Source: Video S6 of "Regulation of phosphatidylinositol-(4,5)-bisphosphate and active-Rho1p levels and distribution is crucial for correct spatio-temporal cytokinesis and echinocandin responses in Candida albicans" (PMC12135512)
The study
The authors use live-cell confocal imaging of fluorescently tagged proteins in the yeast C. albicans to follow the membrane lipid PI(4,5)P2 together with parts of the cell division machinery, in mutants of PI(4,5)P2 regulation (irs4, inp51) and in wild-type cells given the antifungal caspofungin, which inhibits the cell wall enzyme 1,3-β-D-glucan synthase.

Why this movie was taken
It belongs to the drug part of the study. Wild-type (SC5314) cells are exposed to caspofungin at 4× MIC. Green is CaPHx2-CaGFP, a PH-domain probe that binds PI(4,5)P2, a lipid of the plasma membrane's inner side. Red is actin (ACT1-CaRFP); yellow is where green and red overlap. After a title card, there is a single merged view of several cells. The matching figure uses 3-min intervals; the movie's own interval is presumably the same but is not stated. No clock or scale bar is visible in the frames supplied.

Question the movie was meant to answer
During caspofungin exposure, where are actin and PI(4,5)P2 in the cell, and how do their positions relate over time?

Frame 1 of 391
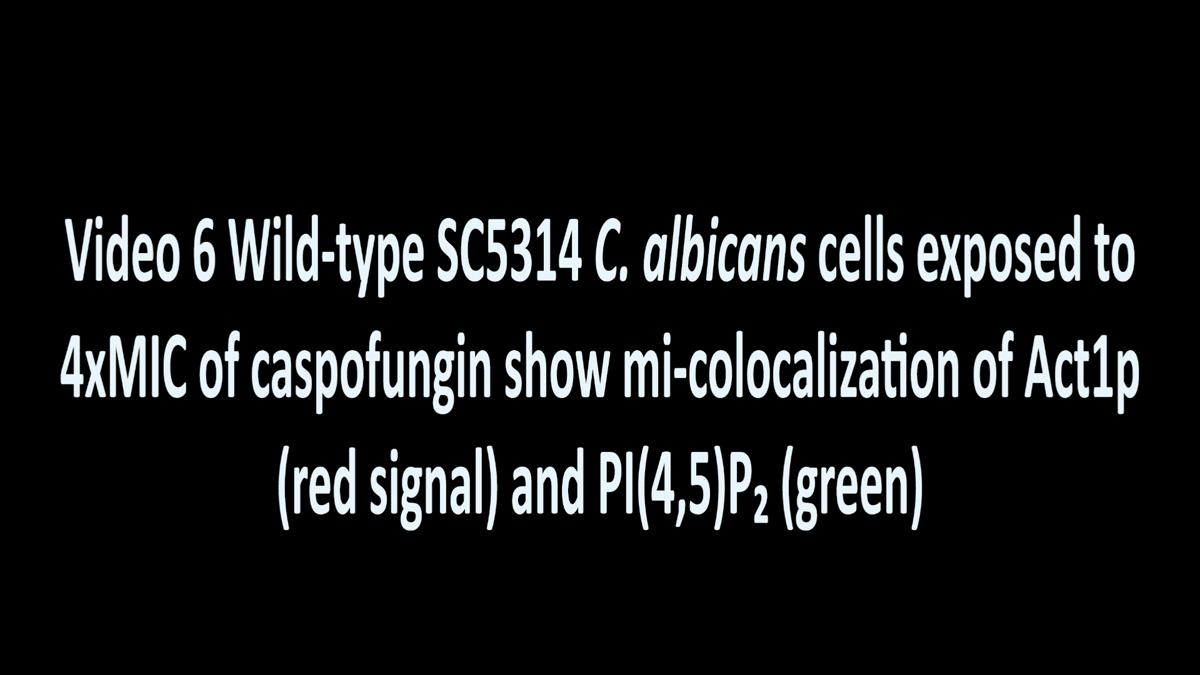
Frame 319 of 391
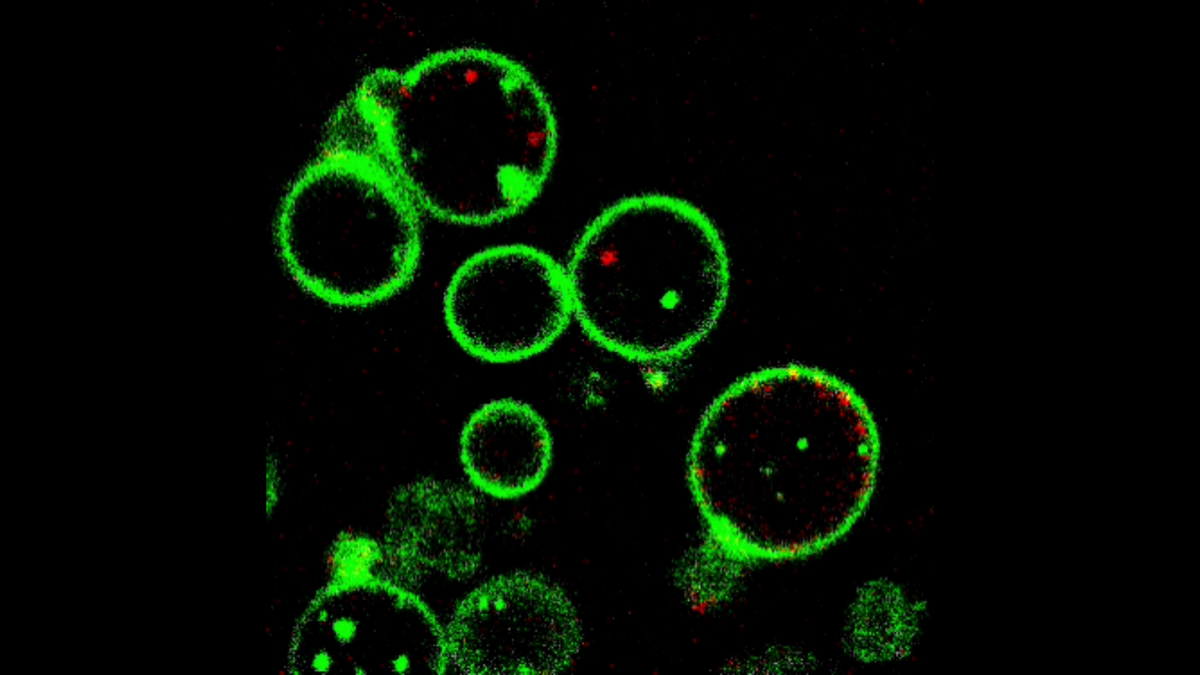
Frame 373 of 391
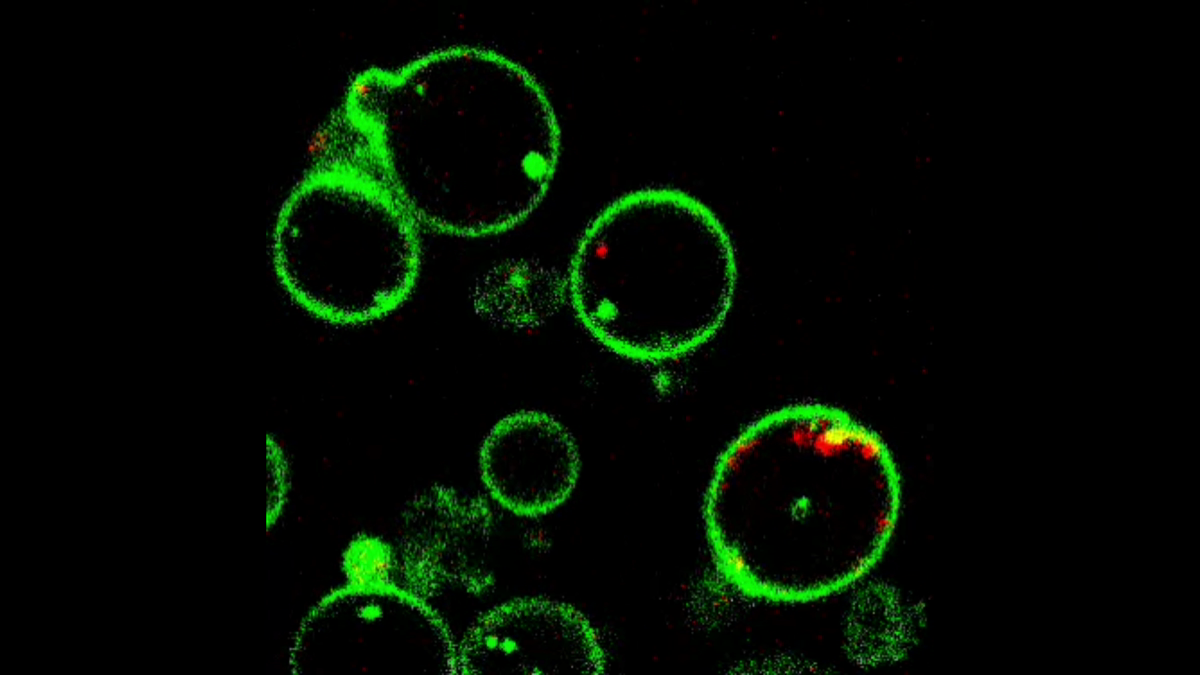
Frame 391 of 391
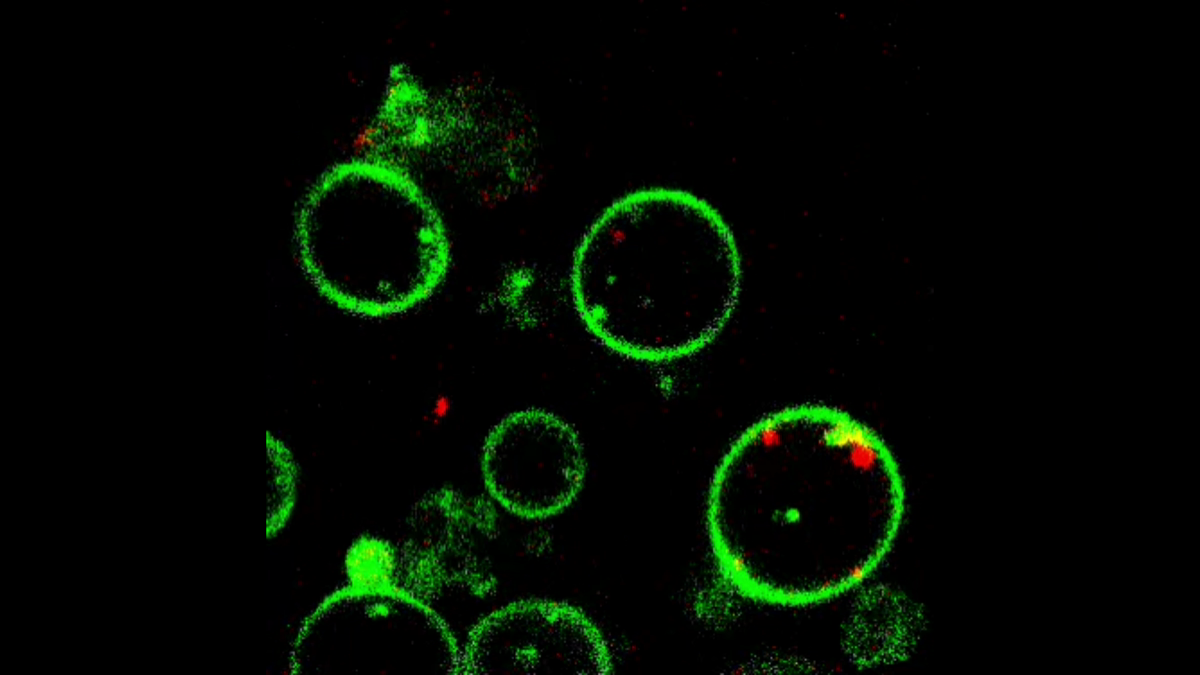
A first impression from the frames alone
Scattered cortical actin coalesces into a clump, then a PI(4,5)P2-rich inward fold appears under it and outlasts the peak of actin. Many small Act1 puncta line the cortex at 319. By 337-346 most of the bright signal is in one large clump plus a smaller one, and a distinct CaPHx2-rich fold is seen beneath the large clump from 364. By 391 the actin is more compact and has partly withdrawn while the fold remains. In the published view of this drug response, actin and lipid are misplaced from each other, so a site where actin comes first and lipid then accumulates is unexpected. It could be stalled endocytosis, actin pulling membrane inward, or a repair site under weakened wall. A caveat is that some actin-probe overlap already sits on this arc at 319-335, so a small lipid platform may have come before the clump. The cell also shifted early on. This is one cell and one plane, and the causal reading is a guess.

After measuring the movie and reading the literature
Actin gathers, membrane folds inward, actin thins
In one yeast cell given an antifungal, actin piles up at one spot on the cell edge and a PI(4,5)P2-rich fold of membrane grows inward there about ten minutes later and is still there as the actin starts to thin; the source paper's own Figure 6 reports this.

Cause is untested: no perturbation, z-stack or untreated two-colour control is available. What is seen is an order of events.

In one caspofungin-treated cell (1 site), actin gathers on the mother cortex and a PI(4,5)P2-marked fold grows inward there. The movie has nine real images, labelled at 3-min steps in Fig 6. Actin is half-maximal at about 5 min and the fold at 14-16 min, whatever threshold is used. Fold depth rises to 30.5 px, against at most 12 px elsewhere. A second red clump has no inner green, so this is not colour bleed.

Three details limit the first reader's account. The membrane is already dented at 6 min, so actin build-up and first bending overlap. The fall in actin rests on the last image, and actin is then still 58-67% of its peak. Coalescence of puncta is not shown, because in-plane cortical actin itself rises between 3 and 6 min.

The mutant movie S2, without drug, has two similar events. In all three selected sites actin peaks before the fold does. But actin being first at onset is not established: in clip 1 both signals rise in the same image, and in clip 2 neck green starts rising before the red jump and the half-rise order flips in at least one window placement. In clip 1 red also partly returns later.

Clumps and folds do not map one to one. Of two prominent clumps in the drug-treated cell, one made a fold. A lipid blob in a neighbouring cell shows 0-6 px of red over eight images, where the same test finds 619-1188 px at the clump. Actin may therefore be neither sufficient nor necessary, though a single plane can miss it.

The safest reading is an actin-associated episode in building one of the aberrant PI(4,5)P2 invaginations already described for this drug and for irs4/inp51. Pulling by actin is plausible but unproven; a lipid or septin platform, ectopic septation or wall repair, and oversized endocytosis all remain open.

It is not new. Fig 6 marks this site and its legend gives recruitment, growth, invagination and dissociation; the Results say actin seemingly pulled the membrane in. The first reader's surprise probably came from 'mi-colocalization', which the Fig 6 title shows to mean mislocalized together. Related C. albicans mutants with wall invaginations at high PI(4,5)P2 are reviewed in PMC5753163. What is left is a measured lag and a similar, less certain order in the mutants.

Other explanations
1. Lipid or septin platform first, recruiting actin. For: the paper says actin came to a site that 'seemed to be enriched with PI(4,5)P2'; S2 clip 2 neck green rises early. Against: no local excess at 3' in S6. Needs a septin or probe time course; not available. 0.35.
2. Stalled or overgrown endocytosis. For: actin with invagination is the normal patch event; the mutants lack the 5-phosphatase or its partner. Against: lasts more than 15 min and is far larger than a patch. Needs a coat marker; not available. 0.25.
3. Ectopic septation or wall repair. For: prior work summarised in the paper found septins, chitin and wall material in these invaginations; C. albicans inp51, sur7 and pil1 lsp1 mutants form wall-filled invaginations. Against: no wall stain here. 0.4. Rivals 1-3 overlap and do not sum to 1.
4. A ready-made fold drifting or rotating into the plane. For: single plane, early cell shift. Against: outline size stable and depth keeps growing after the cell settles. Needs z-stacks; not available. 0.08.
5. Red-to-green bleed: excluded by the second clump. 0.02.

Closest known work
Nearest: PMC12135512 (the source, opened): same cell, same site, same order, same pulling idea. Left as new: only the measured lag, the 6' dent, and the similar order in the mutants' movie.
PMC5753163 (opened at keyword passages; review): C. albicans sur7, pil1 lsp1 and inp51 mutants form wall invaginations linked to raised PI(4,5)P2, with actin patches misplaced to mother cells in sur7 and pil1 lsp1. Same kind of structure; no actin-versus-lipid time order in the passages read. It cites Badrane 2012 on caspofungin, which I did not find or open.
PMC8942462 (opened at keyword passages): PI(4)P and caspofungin sensitivity; no match in those passages.
PMC6908435, PMC4386032, PMC6977972 (abstracts only): actin drives normal endocytic invagination, with patch protein lifetimes around 20 s in fission yeast; here the event lasts many minutes.

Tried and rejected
Colour bleed: rejected with the second clump. Lipid platform at 3': not detected. Focus change: outline axes stable. First polar map clipped the cell top at 0'; redone. Whole-daughter measure for S2 clip 2 was contaminated by the membrane ring; replaced by a hand-placed window and jittered, which showed the half-rise order is not robust in every placement. Myo1 movies as controls: not informative for actin. Not possible with these files: z-stacks, latrunculin, coat, septin or wall markers, untreated control.

